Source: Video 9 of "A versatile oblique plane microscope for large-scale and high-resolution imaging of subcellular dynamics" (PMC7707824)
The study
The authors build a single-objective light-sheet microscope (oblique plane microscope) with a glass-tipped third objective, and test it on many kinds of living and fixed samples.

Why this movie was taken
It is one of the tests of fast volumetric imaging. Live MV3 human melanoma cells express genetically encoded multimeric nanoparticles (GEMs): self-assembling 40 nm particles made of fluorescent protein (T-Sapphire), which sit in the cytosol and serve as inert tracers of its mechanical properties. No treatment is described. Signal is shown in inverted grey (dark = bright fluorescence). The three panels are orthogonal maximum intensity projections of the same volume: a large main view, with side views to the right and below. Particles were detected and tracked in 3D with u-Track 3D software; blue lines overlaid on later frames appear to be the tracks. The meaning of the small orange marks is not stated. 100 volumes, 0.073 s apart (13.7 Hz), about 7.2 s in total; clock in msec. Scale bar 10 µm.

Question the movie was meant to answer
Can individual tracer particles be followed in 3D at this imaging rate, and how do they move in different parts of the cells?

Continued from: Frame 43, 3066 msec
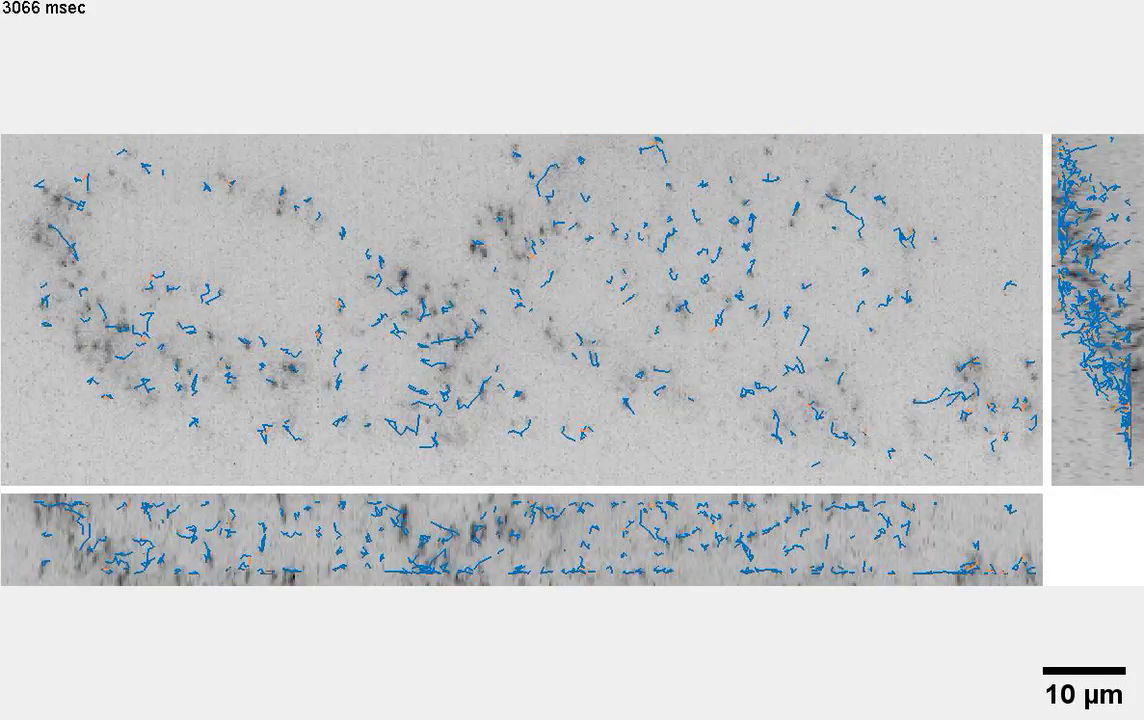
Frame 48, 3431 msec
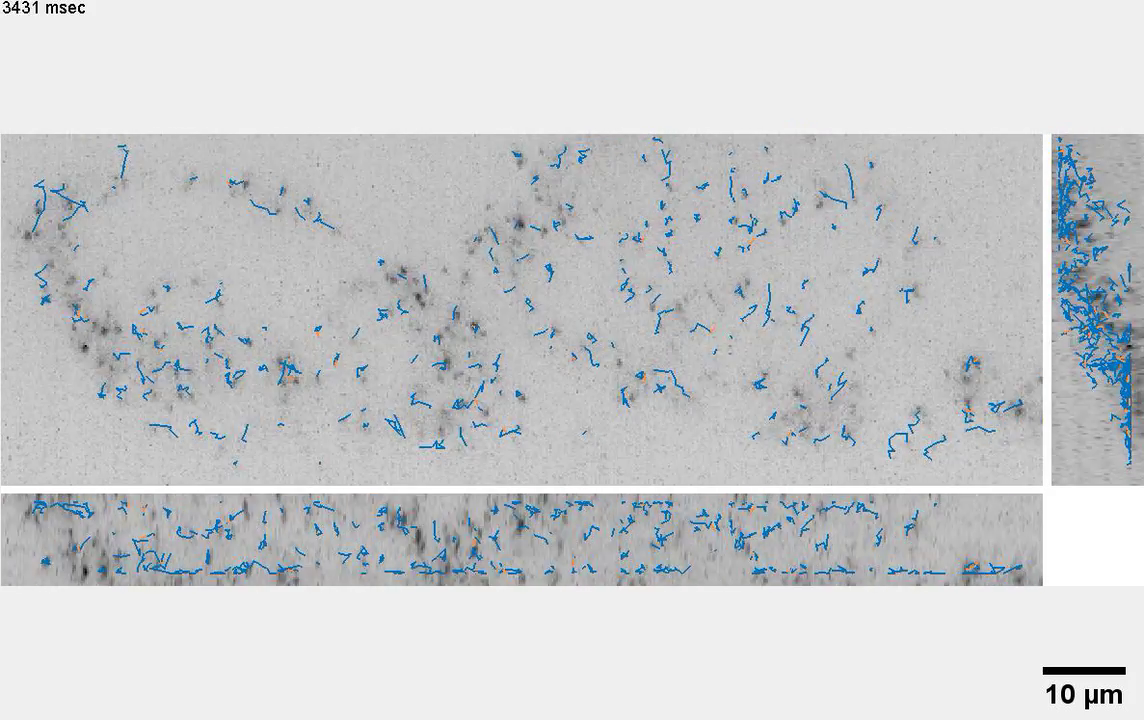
The GEMs keep mixing locally, and alignment along the oval's upper rim returns without building into a stream. After the row there had broken up, two rim-parallel tracks lengthen over a few volumes to about 3 µm. One soon stops growing. The other, nearer the cluster, keeps extending with a faint spot just beyond its tip, so it may follow one real particle moving along the rim rather than links between neighbours; a surface under the rim could be limiting motion across it. The oval's upper interior stays empty.

In the sparser right-hand cell, compact tracks still dominate, but a nearly straight one about 4 µm long appears near its upper right between 3285 and 3358 msec. Sparseness therefore does not make every path there reliable.

At the cluster's lower edge, the earlier zigzag is replaced by one with nearly parallel back-and-forth legs, as if the tracker switched between two particles. In the cluster's upper part, dark clumps remain while tracks thin out, again consistent with poor linking rather than immobility.

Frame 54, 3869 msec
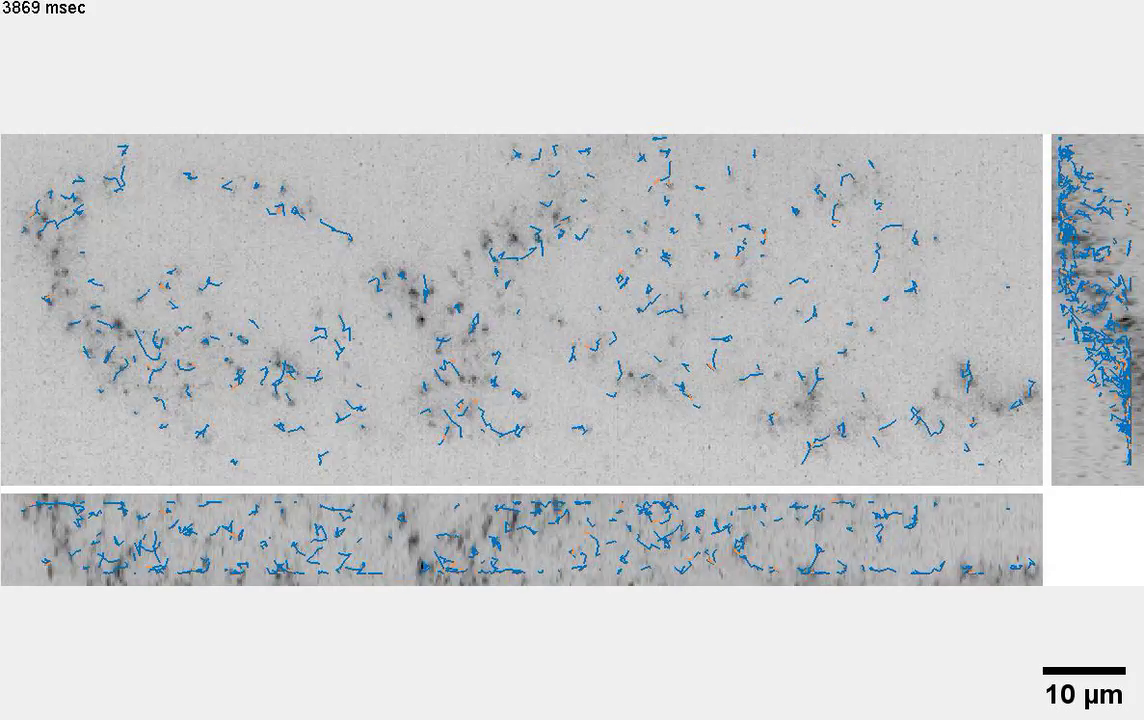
Neighbouring GEMs on the oval's upper rim now move very differently. One rim-parallel track advances by about 2.5 µm, with a faint spot visible just beyond its tip in most volumes, so a real particle is probably travelling. A 40 nm particle would seldom diffuse that far in 438 msec and typical motors are slower, so this looks like a rare excursion guided along the rim, although linking errors remain possible. Farther back on the same rim, another spot has hardly left its place for about 2 s, longer than free wandering would allow; it is probably tethered, caged or an aggregate.

The rim as a whole has also become poorer in GEMs: its signal is now roughly half that of the first second, while the left edge and the cluster have not dimmed, so bleaching is not the reason. Particles have probably spread along the band or out through the upper limit of the imaged depth, where most of the loss lies.

At the oval's lower-left edge, the dense patch loosens and short tracks emerge, again suggesting that its particles are mobile but hard to link when crowded. A path below the oval grows to about 4–5 µm, then persists with little extension. Beside the far-right patch, another path curls into a loop before disappearing. The oval's upper interior stays clear.

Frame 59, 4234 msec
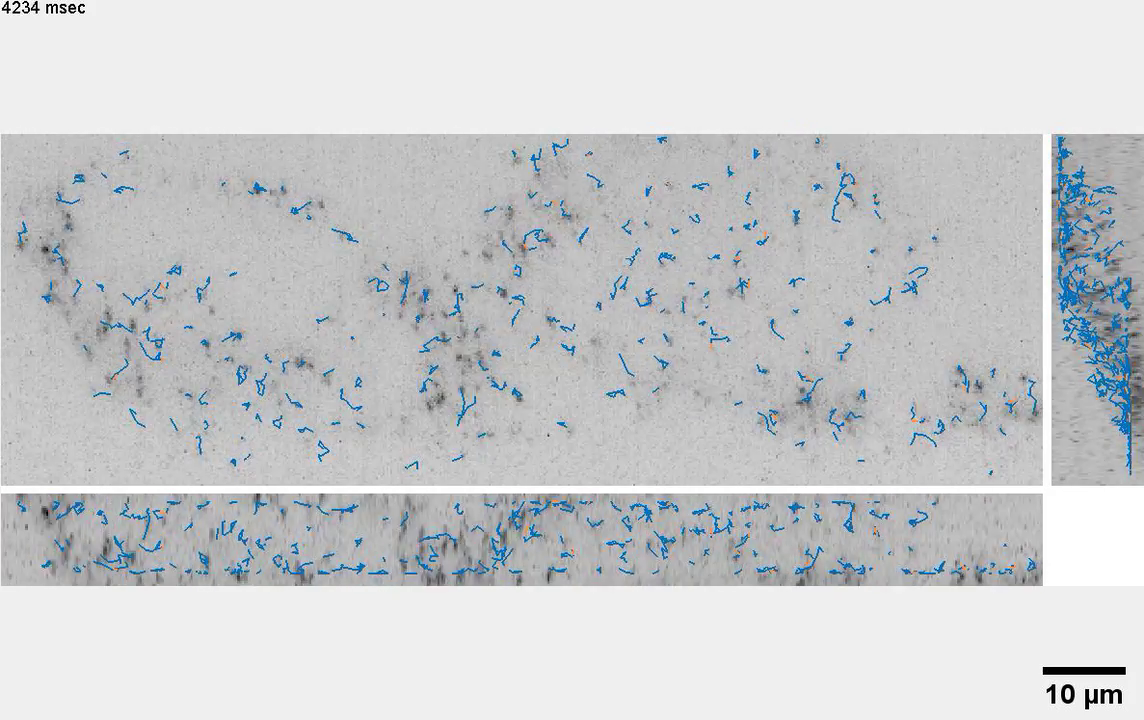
The GEMs keep mixing, and the particle that seemed to be travelling along the oval's upper rim stops making progress. Its track's leading end edges forward once, then holds for about 300 msec while the trailing part shortens, so the travel was a brief excursion, not maintained transport. Shortening from behind also supports an overlay that shows only recent positions, about the last 0.7 s, so compact tracks describe recent motion rather than a particle's full history.

The GEM-rich patch at the right-hand cell's lower edge becomes denser still, along the volume's lower boundary. Particles there are probably still being supplied from cytosol just outside the imaged depth.

At the upper left edge of the cluster between the two cell regions, an extended path shrinks into a small loop, fitting random reversals. In the right-hand cell, a hooked path suddenly reaches about 5 µm by 4015 msec and then barely grows, so a mislink is likely there. Dense particles at the cluster's lower edge gather into a dark clump with few tracks, again probably poorly resolved rather than immobile. The oval's upper interior remains clear.

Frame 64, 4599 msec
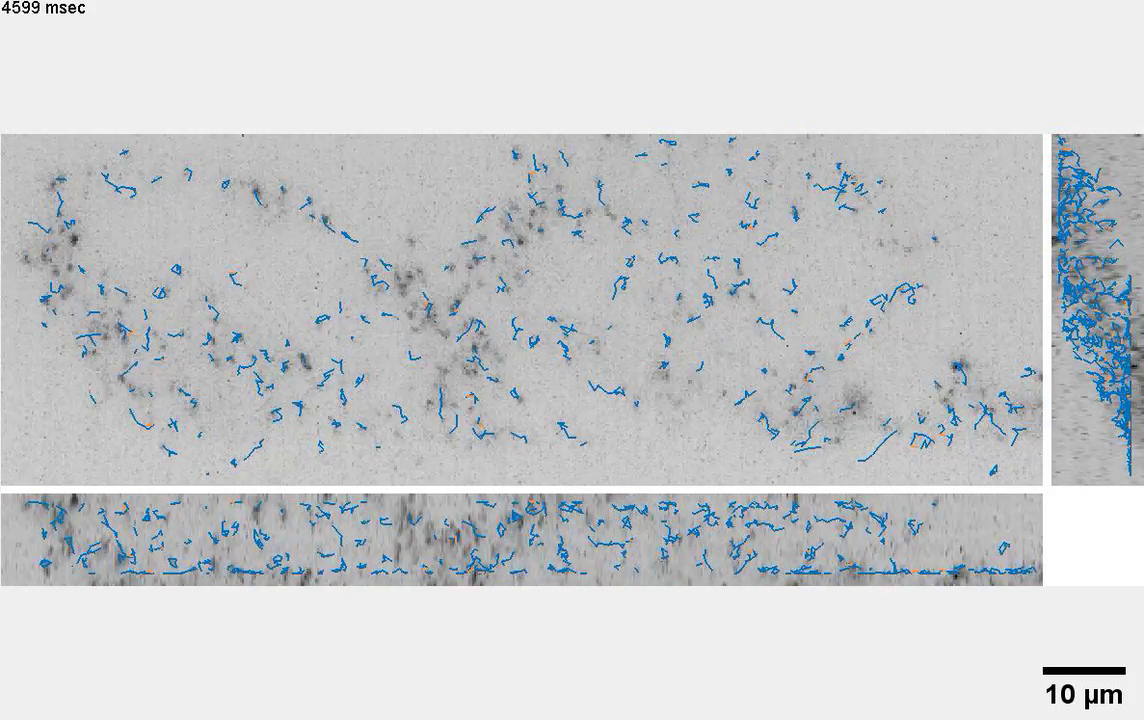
The GEMs keep mixing locally, and the patch at the right-hand cell's lower edge reaches its fullest so far. It now covers roughly 100 µm² and carries several times the signal it had in the first second, nearly all of it at the bottom of the imaged depth. The supply of GEMs to that edge has changed over a few seconds, whether by flow, diffusion or movement of the cell surface, even though no stream shows in the tracks.

The dark clump at the lower edge of the cluster between the two cell regions disperses as tracks appear there, supporting crowding rather than immobility. Dense spots now lie in the cluster's upper part, where tracks are sparser.

Just below and to the left of the far-right patch, a path lengthens gradually to about 5 µm along the volume's lower boundary. Most of that gain comes within about 220 msec, far too fast for a typical motor and unlikely for free diffusion of a 40 nm particle, so successive mislinks remain likely.

Below the oval, several compact tangles persist with little net displacement, consistent with slow diffusion or transient caging. The rim track resolves into a row of short pieces. A small track now projects into the oval's lower interior, but depth is unresolved there.

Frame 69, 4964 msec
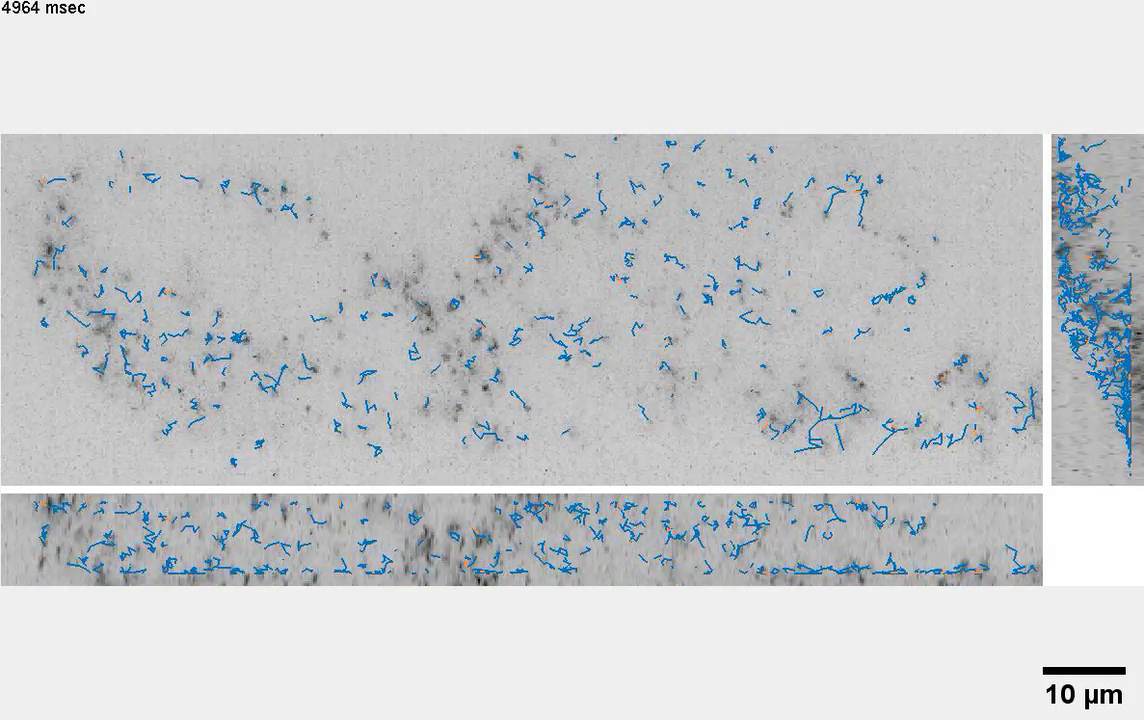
The GEMs keep mixing locally while the cytosolic layout holds. Below the empty oval, one fairly straight path shrinks to a small tangle beside another compact one, as expected when a randomly moving particle reverses and only its recent positions are drawn. An extended zigzag in the right-hand cell contracts similarly, so neither particle shows sustained transport.

Near the lower left of the far-right patch, tracks several micrometres long build up over a few volumes into a branching figure. An inert 40 nm particle cannot branch, so these are several tracks overlapping in projection. Many tracks in this region lie along the volume's lower boundary, where lost depth information could also encourage mislinks.

Tracks leave the right end of the oval's upper rim and reappear farther left, again without a continuous stream. The small track projecting into the oval's lower interior vanishes within one volume, leaving no evidence of particles inside the probable nucleus. The cluster's dark clumps remain poorly tracked.

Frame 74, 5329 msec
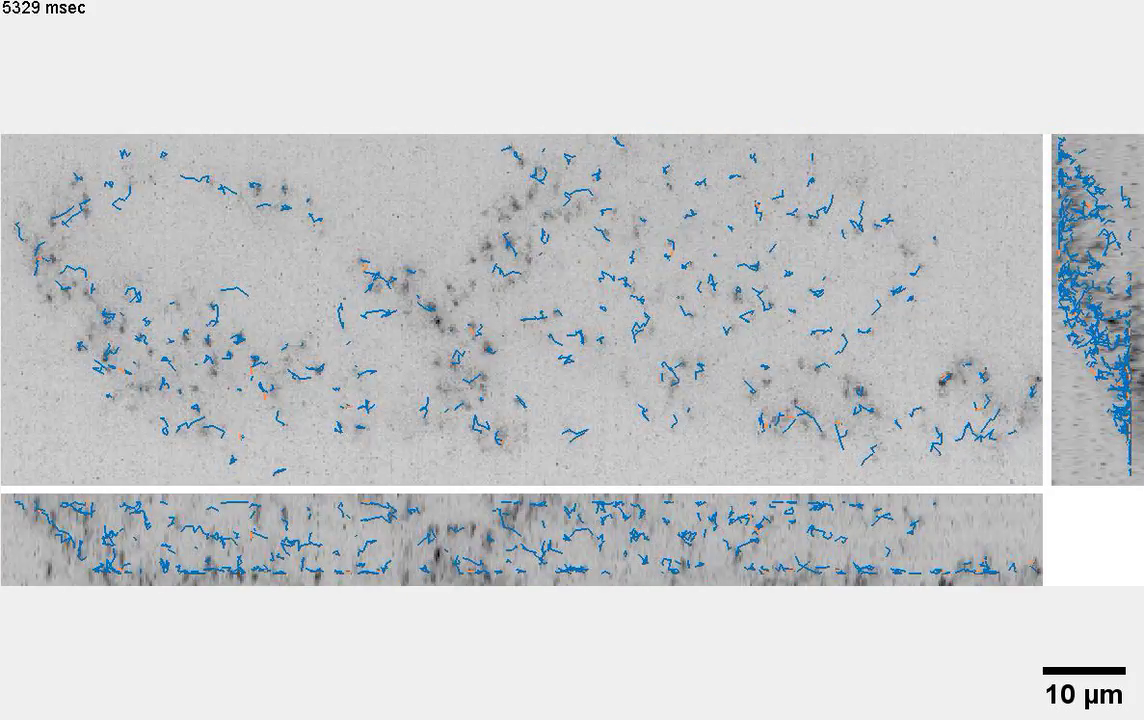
The GEMs keep mixing by local random motion, and some ambiguous tracks become clearer. The branching figure beside the far-right patch breaks into separate pieces, as expected if several particles' paths overlapped in projection.

Tracks fill the upper left arm of the cluster between the two cell regions, where dark clumps had few before, again pointing to poor linking rather than immobility. Just left of there, two paths about 3–4 µm long appear within a few volumes and then barely lengthen, so they give no evidence of sustained transport.

At the oval's upper left edge, new tracks run roughly along the rim, consistent with a nuclear surface limiting motion across it, although the narrow band could bias this. Another path lengthens over the oval's lower margin. The lower side view appears to place it along the volume's upper face, so its particle probably lies in cytosol over the nucleus, not inside it. The upper interior stays clear.

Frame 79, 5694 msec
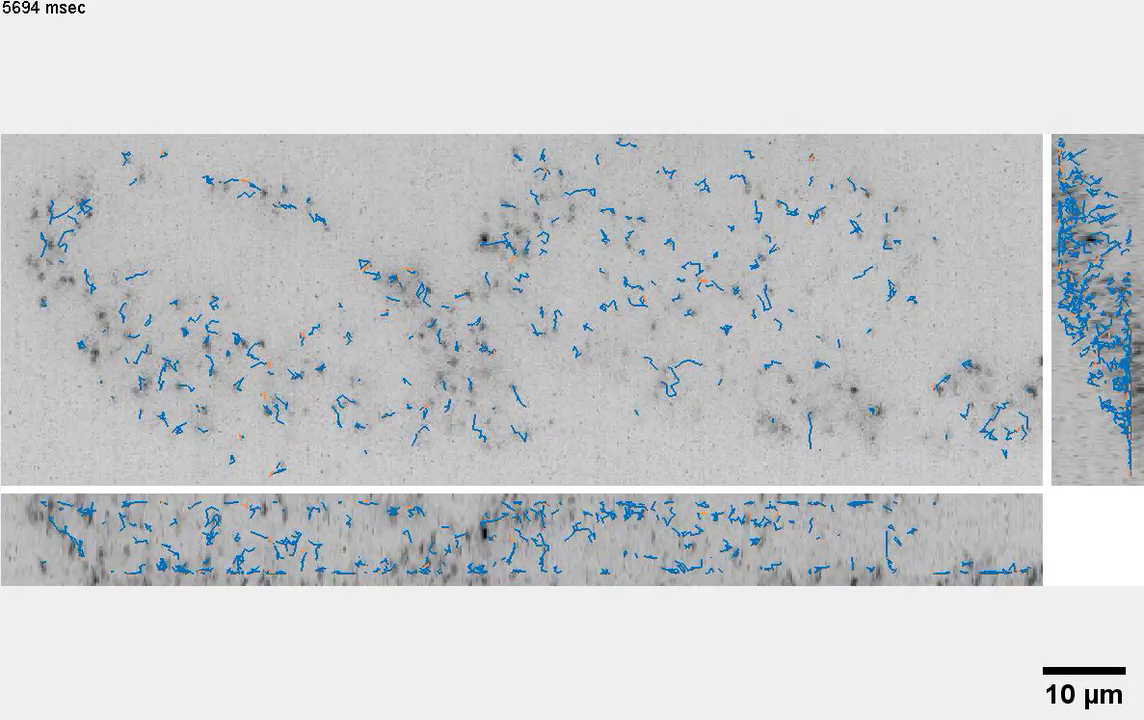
The GEMs keep mixing locally, and tracking success shifts from place to place without the cytosolic layout changing. Beside the far-right patch, the pieces of the former branching figure largely disappear while many particles stay; only one path about 4 µm long remains, so its absent neighbours more likely reflect lost links than departed GEMs.

In the upper arm of the cluster leading toward the right-hand cell, signal concentrates into one very dark spot within a volume or two, also visible in the side views. Several GEMs have probably come together by chance within the optical blur; a brighter aggregate arriving is possible, and one time point cannot separate them.

Near the right-hand cell's outer edge, a track probably corresponds to the nearly vertical path about 5 µm deep in the lower side view. It appears quickly, making a mislink across depth likely. The path over the oval's lower margin ends, while the oval's upper interior stays clear.

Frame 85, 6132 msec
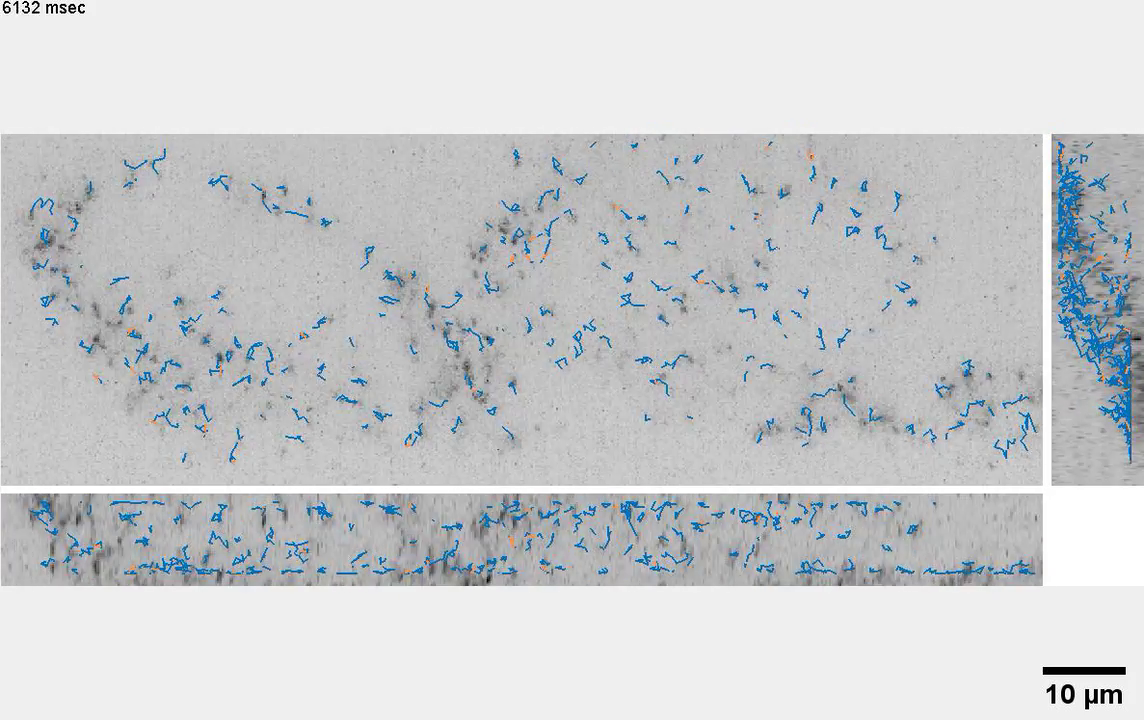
The GEMs keep mixing locally by thermal motion, and the very dark spot in the cluster's upper arm disperses within about one volume, leaving paler signal. This favours a chance overlap of several particles over a lasting aggregate, although a bright aggregate moving out of view remains possible.

To the left of the far-right patch, where particles stayed but tracks had largely vanished, many short tracks now reappear in various directions. That supports lost links rather than departed or immobile GEMs. The deep path near the right-hand cell's outer edge disappears without further travel, so it remains unconfirmed.

At the cluster's lower edge, a path several micrometres long appears abruptly, persists for about two volumes and then shortens, again unlike sustained transport. A nearly straight segment also appears suddenly along the oval's upper rim, where aligned neighbours make mislinking likely. The oval's upper interior stays clear, consistent with nuclear exclusion.

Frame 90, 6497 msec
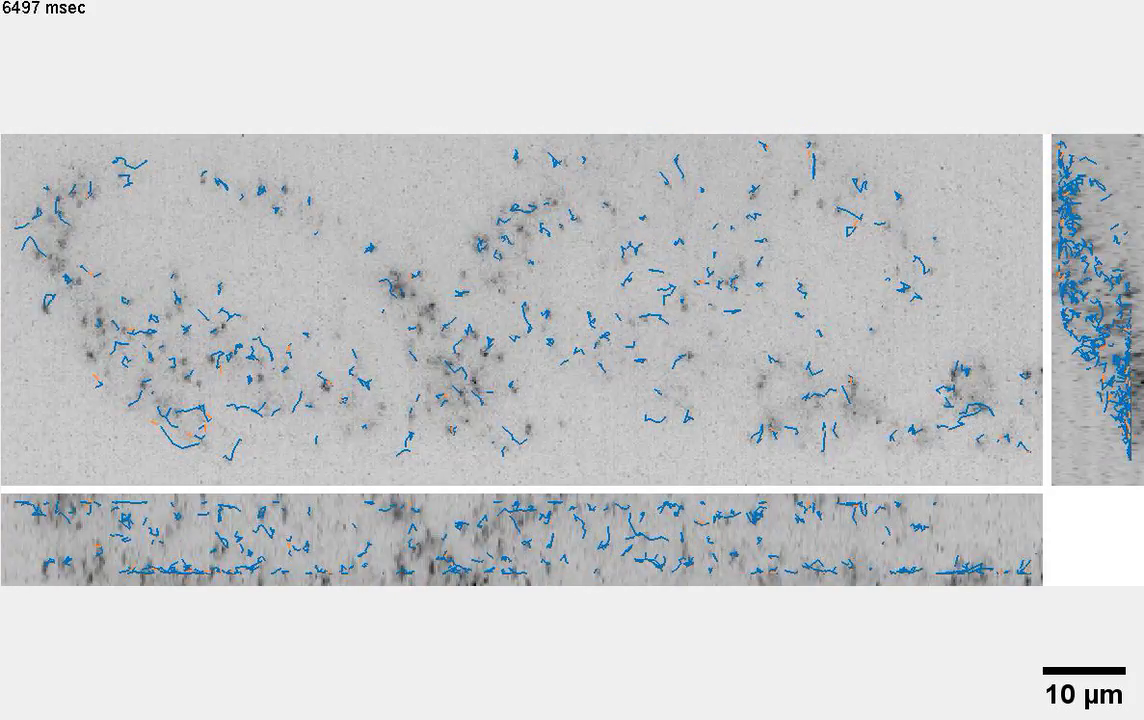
The GEMs keep mixing locally by thermal motion, and the longest apparent excursions again fail to become sustained journeys. Below the empty oval, a nearly straight path lengthens to several micrometres by 6424 msec, then vanishes by the next volume; another on the right side of the cluster between the two cell regions also appears and is largely lost. These brief paths are weak evidence for fast motion, since links among neighbouring particles could produce them.

At the lower left, a curved path extends in steps to about 5 µm. Many tracks beneath the oval lie along the volume's lower boundary, so truncated depth may favour mislinks, although a rare excursion is possible. The straight segment on the oval's upper rim persists with little extension, then disappears, arguing against steady transport there. In the cluster's upper left arm, dark particle groups remain despite few tracks. The oval's upper interior stays clear, consistent with nuclear exclusion.

